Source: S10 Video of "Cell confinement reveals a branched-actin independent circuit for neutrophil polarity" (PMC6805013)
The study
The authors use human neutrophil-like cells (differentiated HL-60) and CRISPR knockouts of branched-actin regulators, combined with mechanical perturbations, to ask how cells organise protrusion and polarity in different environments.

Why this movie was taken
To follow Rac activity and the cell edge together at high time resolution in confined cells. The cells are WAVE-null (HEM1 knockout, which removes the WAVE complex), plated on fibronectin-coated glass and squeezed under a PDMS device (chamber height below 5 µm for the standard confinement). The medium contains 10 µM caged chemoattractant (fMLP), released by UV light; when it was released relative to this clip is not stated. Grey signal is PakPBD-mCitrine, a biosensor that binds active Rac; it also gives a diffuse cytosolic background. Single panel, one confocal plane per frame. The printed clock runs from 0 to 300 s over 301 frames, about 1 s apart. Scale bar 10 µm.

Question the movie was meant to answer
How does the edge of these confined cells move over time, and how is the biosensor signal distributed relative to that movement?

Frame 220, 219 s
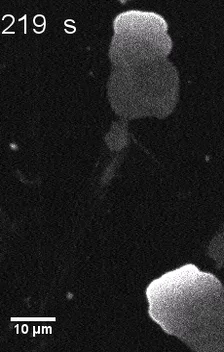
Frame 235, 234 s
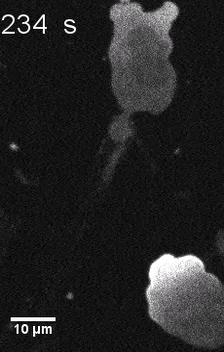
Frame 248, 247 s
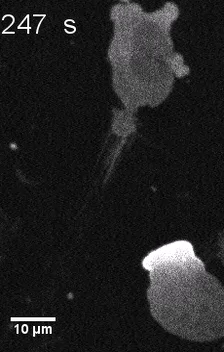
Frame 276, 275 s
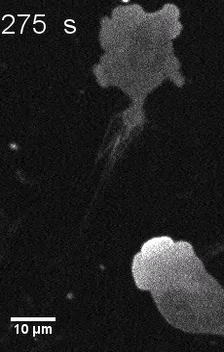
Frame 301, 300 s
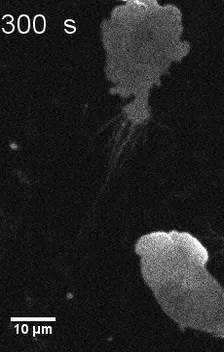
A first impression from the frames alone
Rac sensor relights stalled edges, but the next bud breaks out a few micrometres away. Seen: after a stall, a rim sharpens on the old tip (about 270 s), yet the bud appears in a notch about 6 µm away. Later, rims light at a cap corner and the opposite shoulder (291 s) without moving, and a bud then appears about 2 µm behind the shoulder. In both cases the bud brightens as it swells. Inference: Rac reactivation may release or prime the front as a whole while local cortex strength or edge shape picks the site. The reverse order, with Rac responding to fresh membrane or stretch, is also possible.

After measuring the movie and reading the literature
Rac flares on still edges usually fade
In one movie of three squeezed neutrophil-like cells lacking WAVE, 14 of 17 patches of still cell edge that lit up with a Rac sensor faded without a bud forming within 12 s and 7 µm; in one cell, twice, a bud did appear a few micrometres from a brightened edge, and whether the brightening helped it is untested.

These WAVE-null neutrophil-like cells, squeezed under a ceiling, move by blebs that sweep back and forth along the front. The first reader saw, in the brighter cell, the Rac sensor relight edges that stayed still, with the next bud breaking out some micrometres away. Whether Rac primed those buds cannot be tested here: there is no Rac perturbation, no cortex marker beside the sensor and no cytosolic reference.

The sequence itself is visible. Before the first bud, at frame 273, the old tip brightened by only 11-14%, 6-10 µm away, and the rim beside the bud site was already among the brightest. The second event, at frame 296, is clearer: a shoulder brightened by about 40% and a far corner by about 27%, the shoulder faded, and a bud emerged 3.6-5.3 µm from the nearest rise peaks, where the rim had not risen. It then swept over the shoulder.

I then collected flares above 20% on static edges in three cells. Of 17, 14 had no advance within 12 s and 7 µm and 3 had advance at the flare. Random bright points did about as well, so flares show no excess. This count has limits. In 2 of the 3, advance came nearby 1 s earlier, the pattern the first reader described; one is event 2. Event 1 is too weak to be in the set, and 5 flares lie close to the image border. Among the other 12, 10 were followed by nothing. In confined wild-type cells 3 of 9 flares were followed by advance, about as expected by chance.

Standing brightness marks future advance better: 18% of the top tenth of edge points advanced within 8 s against 2.5% of the lower half, in the same direction in 3 of 3 cells. Among brighter points a recent rise added nothing detectable, 6% against 12%, interval including zero. But one cell supplies most points, and in the other two, including the cell of the finding, rising rims did as well as or better than falling ones in several bins.

The paper already holds that Rac marks a zone permissive for bleb propagation and that extension on average precedes Rac by six seconds; its kymograph shows Rac-positive edge that is momentarily still. Bud sites leaned concave, as in Dictyostelium, weakly (11 sites; p=0.03 or 0.07).

What is left is modest: in this one movie, a local Rac rise was usually not followed by a bud. Cause and mechanism are untested.

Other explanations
1. First reader's reading: Rac primes the front as a whole and cortex or shape picks the site, 30%. For: no rise at the site in 2 of 2 events; 2 of 17 flares had advance nearby just before advance at the flare; onset sites lean concave, median percentile 0.71 in the Rac-rich edge, p=0.03, but p=0.07 against all edge, N=11. Against: no excess of later advance over random bright points; event 1's site was already Rac-bright. Cortex strength was not measured. S9 shows dim F-actin in new lobes, by eye only, which does not test site choice.
2. Focus, thickness or display artefact, 12%. No reference channel. Against: in event 2 two separate rims brighten on a fixed contour while the rim between holds or falls. For event 1 the rise is near the error and this is harder to exclude.
3. Relit rims are echoes of earlier extension, 8% for these cases. Against: they had been still for several seconds. For: velocity-to-Rac correlation in cell C peaks at +3 s (0.326) on a plateau to +12 s; R and B not obtained.

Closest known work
PMC6805013 (source, opened in passages and figures), the nearest: same cells, permissive Rac zone, extension leading Rac on average. Left as new: only the event-level count of static flares and their fate.
PMC5532237 (opened, passages): Dictyostelium blebs prefer concave regions; geometry predicts sites in rounded cells. Same idea for site choice; different cell, no Rac in the passages read.
PMC8942371 (opened, passages): Rac1-GTP high about 20-30 s before protrusion, lowest at peak speed. Different protrusion type; local Rac leads there.
PMC13364714 (abstract opening only): Rac1-GTP at the rear of stable leader blebs; different cell and bleb type.

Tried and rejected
Time-smoothed profiles could leak bud light into the pre-onset frame; remeasured unsmoothed. The a check percentages use the lightly smoothed maps. Bud catalogue: 19 onsets, 11 on a static edge because sweeping blebs merge; site level percentile median 0.68, rise median -6%; rise above 10% in 3 of 11, so some sites do rise. Distance from bud to strongest riser showed no consistent pattern against the random value. Velocity-Rac lag failed for R and B. In wild type, 3 of 9 flares were followed by advance, against about 2 expected from its random points, so that control does not show flares are inert. S11, S14, S9 unsuitable.

